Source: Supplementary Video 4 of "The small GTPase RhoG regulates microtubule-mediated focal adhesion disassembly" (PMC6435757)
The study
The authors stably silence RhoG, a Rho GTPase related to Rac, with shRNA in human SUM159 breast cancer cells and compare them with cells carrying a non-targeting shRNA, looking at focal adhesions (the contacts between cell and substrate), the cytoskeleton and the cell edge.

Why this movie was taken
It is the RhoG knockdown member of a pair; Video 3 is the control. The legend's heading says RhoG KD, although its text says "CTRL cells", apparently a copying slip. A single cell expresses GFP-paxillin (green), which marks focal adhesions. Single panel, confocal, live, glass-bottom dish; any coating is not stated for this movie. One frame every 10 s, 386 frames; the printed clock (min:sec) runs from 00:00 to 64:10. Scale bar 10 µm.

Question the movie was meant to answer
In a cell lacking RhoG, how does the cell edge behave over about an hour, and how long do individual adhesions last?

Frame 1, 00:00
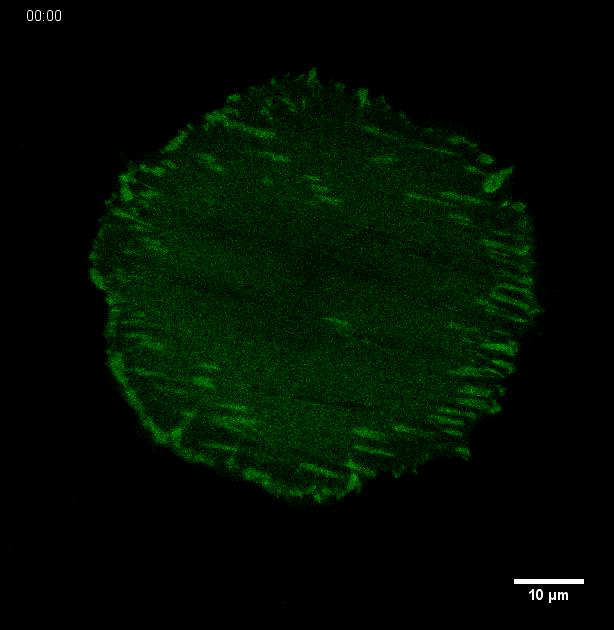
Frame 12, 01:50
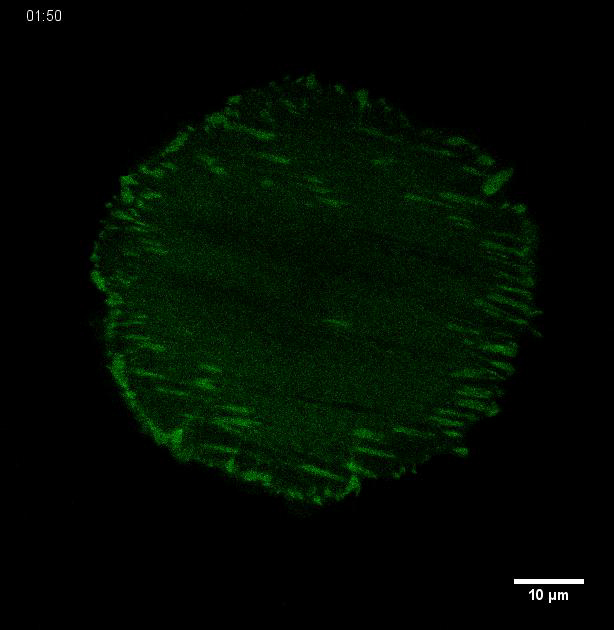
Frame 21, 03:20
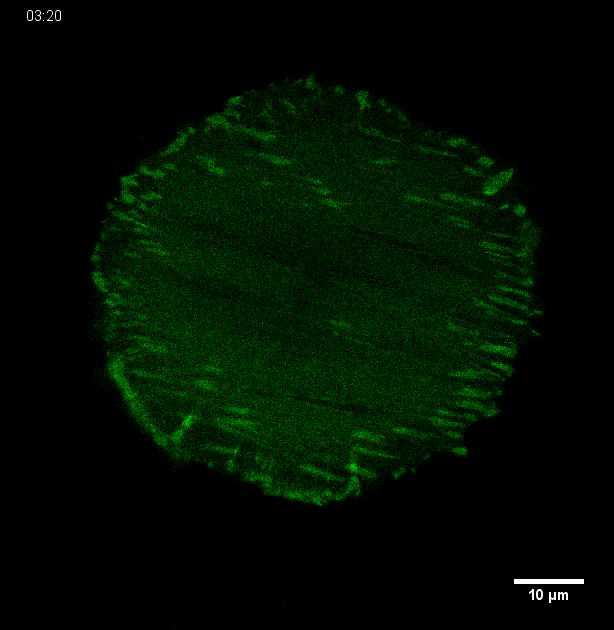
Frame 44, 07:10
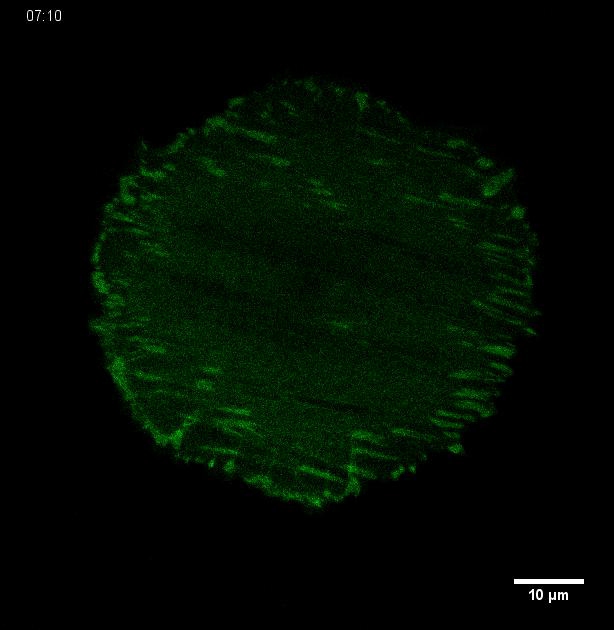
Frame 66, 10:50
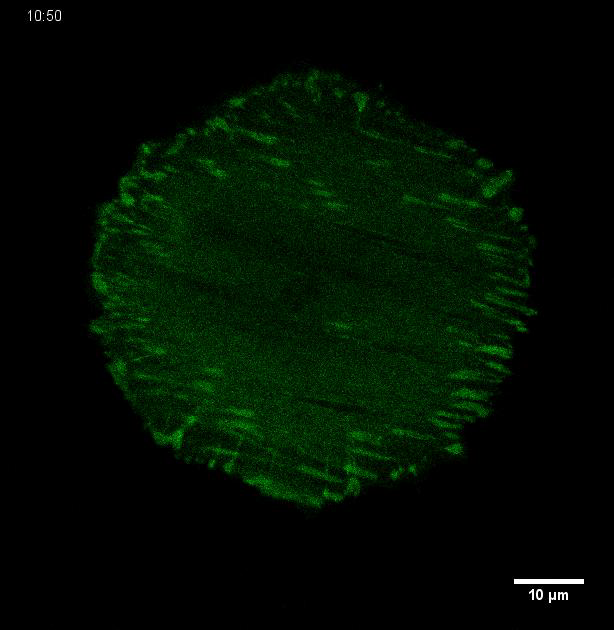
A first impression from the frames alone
The adhesion core converges while the cell edge spreads outward. Seen: long-lived adhesions on opposite flanks move toward each other by about 1.5-4 µm over the hour. Over the same hour the cell area grows by about 7% and some margins end farther out, by up to about 6 µm at the upper left. Opposite directions of motion exclude stage drift. The zone between the edge and the large adhesions therefore widens in places. Inference: contraction of the central stress-fibre network and peripheral protrusion appear uncoupled, so adhesion creep need not pull the edge in. RhoG loss might favour this, but one cell cannot show it.

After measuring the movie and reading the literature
Adhesions slide inward while parts of the edge spread
In one RhoG-depleted cell, long-lived adhesions slid inward along their own axis by about 2.4 µm in an hour (27 of 29 on the two flanks) while parts of the cell edge advanced, but a control cell's adhesions also slide inward and such sliding is already known.

What cannot be settled comes first: the cause is untested, because neither actin, myosin nor force was imaged, and there is one whole knockdown cell and one whole control cell.

Focal adhesions are the cell's grips on the glass, and larger ones usually mark the ends of contractile stress fibres. The first reader saw these grips draw together while the edge spread. In this cell that is real. Of the 32 fibre-aligned adhesions that lasted the whole hour, ten of ten on the left moved right and 17 of 19 on the right moved left, by about 2.4 µm at a near-steady pace. The reader's named refutation, outer ends shortening without inward growth, failed: both ends moved the same way in 32 of 32. Adhesions did shorten by about 1 µm on average, so outer-end loss adds to the shift. Sliding is not universal: of all 115 tracks of at least 20 minutes, 28% did not move inward.

Cell area rose about 7%. The edge advanced 3-5 µm at the upper left and 1-3 µm at the right and lower right, but withdrew 2 µm at the bottom and 1 µm at the upper right. Along the rays of left-moving adhesions it had advanced in only 9 of 19. The gap between adhesions and edge widened in 24 of 32.

A single converging core is the less likely picture. Adhesions in the middle travelled as far as those near the flanks, and one moved left while two neighbours 3.5 µm away moved right, away from it. But the diverging case is small, the other ten opposite pairs approached, and uniform shrinkage still fits 59% of the variation. I favour separate sliding along each fibre, at about 80%. Myosin pull is inference, and treadmilling of paxillin cannot be separated from sliding. Inward travel showed no detectable link to local edge motion, which agrees with uncoupling but is weak proof.

RhoG is not implicated. In the control 34 of 37 long tracks at the two ends moved inward, 30 with both ends, and matched rates were similar (25 and 20 nm/min, p = 0.64). Only the widening gap was less clear there.

The paper says adhesions translocate inward as they mature and plots a larger adhesion-to-edge distance in fixed knockdown cells; I found no plot of adhesion motion. The nearest paper I opened, PMC8610420, describes long-lived adhesions sliding as their fibre shortens. What remains new is only a measured description in one cell.

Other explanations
(1) Contraction of one connected central network, the first reader's wording: about 12%. For: 59% of variance fits uniform strain and most opposite pairs approach. Against: undiminished motion in the middle and the diverging neighbours, which rest on one adhesion and two partners. A looser network in which fibres shorten separately is not excluded.
(2) Treadmilling rather than sliding of the same integrins: not separable with one exchanging marker; may act together with any of these.
(3) Outer-end shortening alone: rejected, 0 of 32, though shortening contributes.
(4) Drift, zoom or focus change: under 1% as the cause; opposite motion within 3.5 µm, growing outline, central texture shift of 0.3 px.
(5) RhoG-specific sliding: not supported. Median inward 25 nm/min (knockdown, n=80 tracks) and 20 nm/min (control, n=32), p = 0.64, one cell each. Two cells cannot exclude an effect either. The wider gap in the knockdown could follow from longer adhesion life.

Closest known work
Nearest opened: PMC8610420 (passages): long-lived sliding adhesions (mean 34 min) at stress-fibre ends move as the actomyosin ahead shortens; it cites Smilenov 1999, 'Focal adhesion motility revealed in stationary fibroblasts'. Same: persistent adhesions sliding along a fibre. Differs: fly epithelium, trailing edge, one end of the fibre. PMC6435757 (opened): same cells; inward translocation stated, not measured. PMC9462884 (opened, passages): tension-dependent translocation of peripheral adhesions to the centre as fibrillar adhesions, citing Zamir 2000 and Pankov 2000, and listing Lu 2020, 'sliding focal adhesions driven by a contractile winch'. Pankov 2000 (PMC2174533) and Lu 2020 (PMC8335633) were tried and are not open, so known only as citations. PMC11217342 (opened, passages): myosin-driven centripetal sliding with rapid disassembly; here adhesions persist. PMC8007706 (opened, passages): wild-type integrin flow about 0.2 µm/min and faster in a mutant; here about 0.04 µm/min. PMC12718634: keyword search only, no match. Left as new: a measured description in one knockdown cell, of opposite sliding continuing beside local edge advance; no new kind of behaviour.

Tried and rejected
Outer-end shortening alone (0 of 32); drift or zoom; faster sliding in the knockdown (p = 0.64); coupling of local edge and adhesion travel (not detected). Uniform contraction is disfavoured, not eliminated (R² 0.59). The first end test used 20 hand-picked adhesions and was replaced by all 32. A check failed partway through the edge rays and was rerun as a check. Raw along-axis medians (control 47, knockdown 25 nm/min) ignore direction and use different axes, so were not used; taken at face value they would make the control faster, not slower. Six further whole-hour tracks lie off the axis and were excluded; at least one, (126,187), ran along the margin.

